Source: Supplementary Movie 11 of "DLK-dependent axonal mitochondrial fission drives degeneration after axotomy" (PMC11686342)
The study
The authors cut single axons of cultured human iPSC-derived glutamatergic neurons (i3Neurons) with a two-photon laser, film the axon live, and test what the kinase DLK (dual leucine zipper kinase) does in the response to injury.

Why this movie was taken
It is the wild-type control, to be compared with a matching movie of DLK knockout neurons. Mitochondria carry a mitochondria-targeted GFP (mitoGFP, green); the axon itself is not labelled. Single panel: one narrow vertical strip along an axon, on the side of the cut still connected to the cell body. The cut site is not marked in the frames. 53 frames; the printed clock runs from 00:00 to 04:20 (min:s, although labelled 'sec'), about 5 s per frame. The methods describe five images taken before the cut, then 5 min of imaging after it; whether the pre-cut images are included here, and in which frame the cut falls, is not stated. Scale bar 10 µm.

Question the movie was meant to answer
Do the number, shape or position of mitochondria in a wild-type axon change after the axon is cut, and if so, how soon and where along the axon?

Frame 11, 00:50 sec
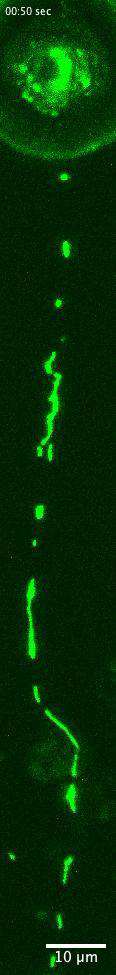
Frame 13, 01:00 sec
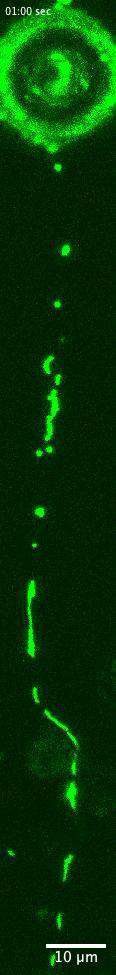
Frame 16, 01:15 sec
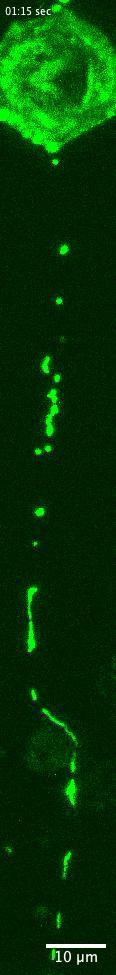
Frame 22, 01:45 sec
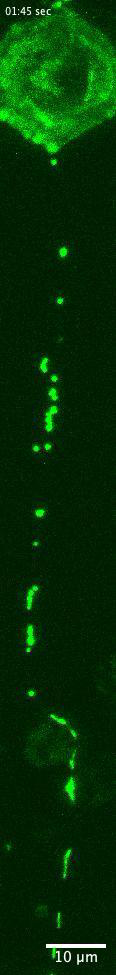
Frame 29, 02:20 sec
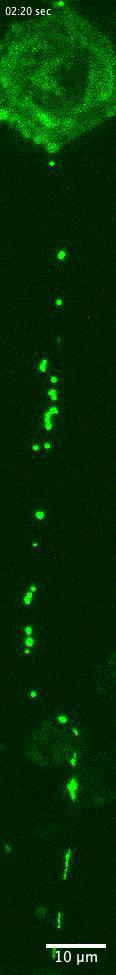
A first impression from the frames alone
Response latency climbs steeply with distance and seems to diverge between 120 and 130 µm, as if mitochondria integrate a decaying signal up to a threshold. Seen: shape change starts within about 10 s at 75 µm, about 25–35 s at 104 µm, about 45 s at 107–110 µm, about 75 s at 115 µm and roughly 90–145 s at 120 µm. It never appears at 130 or 140 µm. Distance squared divided by latency falls several-fold over this range, so a freely diffusing front fits poorly. Organelle size alone does not explain the limit, because the short slender rod at 140 µm stays unchanged while larger mitochondria nearer the cut contract. Inference: each mitochondrion may respond once its cumulative exposure (for example matrix calcium load) crosses a threshold. An exposure that falls with distance would then give a slowing front and a sharp edge without any travelling wave. Membrane resealing could set where the edge lies. The notes describe the slowing; the integrator reading is new.

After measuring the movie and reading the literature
Mitochondria further from the cut react later
In all three cut nerve fibres that could be timed, mitochondria near the cut rounded up within seconds and those about 100 µm away took roughly 20 seconds to a minute, but the apparent stopping point near 130 µm in this movie was not a general limit, because mitochondria at or beyond that range did react in both other fibres.

Two tests this idea needs could not be run: matrix calcium and mitochondria in one axon, and a longer recording of this axon. The cause of the delay is untested.

Seen here: after the cut, mitochondria shorten in order of distance, within the first post-cut frame at 26-36 µm, by 7.5 s at 71-77 µm, 22 s at 89 µm, 27 s at 103 µm and about 40 s at 109 µm. Two of two rods beyond 130 µm had not rounded at 212 s. The order repeats in both other DLK-intact axons timed at 5 s resolution (3 of 3 axons; rank correlations 0.97, 0.96, 0.93), without significant dependence on mitochondrial length. The steep rise the first reader saw is real.

The divergence between 120 and 130 µm is weak. The 124 µm mitochondrion is a saturated blob that was shrinking before the cut and has no clear onset: 27 s by length, roughly 100-130 s by roundness. The 117 µm part of the bent mitochondrion thins before its 109 µm part. One non-responder was being stretched and sprang back at the cut frame. An exponent near 4.4 beats distance squared, but on one axon this cannot tell a steep front from a barrier.

There is no general limit at 130 µm. In the other axons three of three mitochondria at or beyond 127 µm responded: Movie 1 at 127 µm (half-time 38 s, earlier than its neighbour at 109 µm), Movie 13 at 127 µm (118 s) and about 144 µm (after about 140 s). In Movie 6 fission extends past 400 µm by 20 min. Against my reading, Fig. 2c apparently shows this axon's far rods still elongated at 5 min; whether they fissioned later is unknown.

The decaying calcium dose is not supported. In one calcium movie the rise is complete within one 5 s frame from 9 to 144 µm, and neither amplitude nor time-integral is smaller far away. That is cytosolic dye, in display units, in a different preparation; matrix load remains possible. DLK knockout is not a clean absence: mitochondria at 38-95 µm still shrink, later at 95 µm.

The paper reports the retrograde wave by 100 µm segments, calcium flooding and the BAPTA block; Fig. 7 adds no distance data. The nearest independent paper, PMC8209475, has Drp1- and uniporter-dependent fragmentation against distance from injury. What remains new is finer timing in three axons, beside a calcium rise without matching delay.

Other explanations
1) Decaying calcium dose plus threshold, with a sharp edge (first reader): about 7%. Deciding test, matrix calcium with mitochondria in the same axon: cannot be run on these movies. For: fission is blocked by BAPTA (Fig. S1e); front steeper than x² here. Against: in Movie 2 (1 bundle) the Fluo-4 rise reaches 0.95-1.00 of peak in one 5 s frame from 9 to 144 µm, its amplitude does not fall with distance (147-180 display units at 22-144 µm, 110 at 9 µm), and the 200 s integral is not smaller far away (116-132 at 104-144 µm, 42-73 at 9-22 µm). Caveats: colour-table units, possible dye saturation, bundle perhaps with uncut axons, cytosol not matrix. In Movie 1, 127 µm (half-time 38 s) precedes 109 µm (68 s): against one sharp distance edge, though not against thresholds that differ between mitochondria.
2) Free diffusion to a fixed threshold (t proportional to x²): about 10%. Fits this axon worse; not fitted in the others.
3) A slow step downstream of calcium (for example DLK/JNK-DRP1, or matrix load) with mitochondrion-specific thresholds and no fixed edge: compatible, untested; overlaps the best explanation.
4) Far rods on another neurite: about 5-10%. Axon unlabelled; but aligned, and one recoils at the cut frame.
5) Bleaching/saturation making the shrinkage: unlikely for abrupt rounding or division at 103-113 µm; a real confound for the 124 µm blob.
6) Size alone: no significant rank correlation of latency with initial length (0.29, -0.22, 0.07 in the three axons), though the samples are small. The one striking inversion (Movie 13, 7.3 µm mitochondrion at 76 µm later than 3.4 µm one at 109 µm) fits a size effect.

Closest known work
PMC11686342 (source, opened): same wave and delay with distance, in 100 µm segments at 10 min steps. PMC8209475 (nearest independent paper; passages opened): axotomy causes Drp1-dependent fragmentation needing the mitochondrial calcium uniporter, with length against distance and time after injury in vivo; the passages read give no second-scale front kinetics. Left as new: only the second-scale, single-mitochondrion delays (three axons) beside a calcium rise that is not delayed over 144 µm. PMC9915495 (preprint), PMC3264548, PMC11639682 and PMC11237086: search abstracts only, not opened.

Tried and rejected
Area and 25%-threshold widths (bleaching/desaturation). Second-moment length (fails on division). Exponential onset fits (unstable for the bent and 124 µm mitochondria). Fixed windows in Movie 1 and DLK KO (drift; half-times before onset): replaced by object tracking. In Movie 1 tracking, the scale-bar/text objects (about 118 and 120 µm) and the objects touching the bubble or debris are spurious; the 16 µm track is unreliable but is among the 11 ranked. DLK KO tracks beyond 130 µm jump between neighbours and were not ranked; nearer ones do shrink (38 µm: 6.5 to 2.4 µm; 57 µm: 7.6 to 3.8; 95 µm: 5.2 to 2.6, mostly after 100 s), so KO is not a clean absence and shrinkage there is also later at 95 µm. Movie 13's earlier 'roughly 145 µm' object was first masked out, then remeasured; its value in the ranking was set by hand (230 s; measured drop about 160-200 s) but its rank is unaffected. Rank p-values treat mitochondria of one axon as independent.

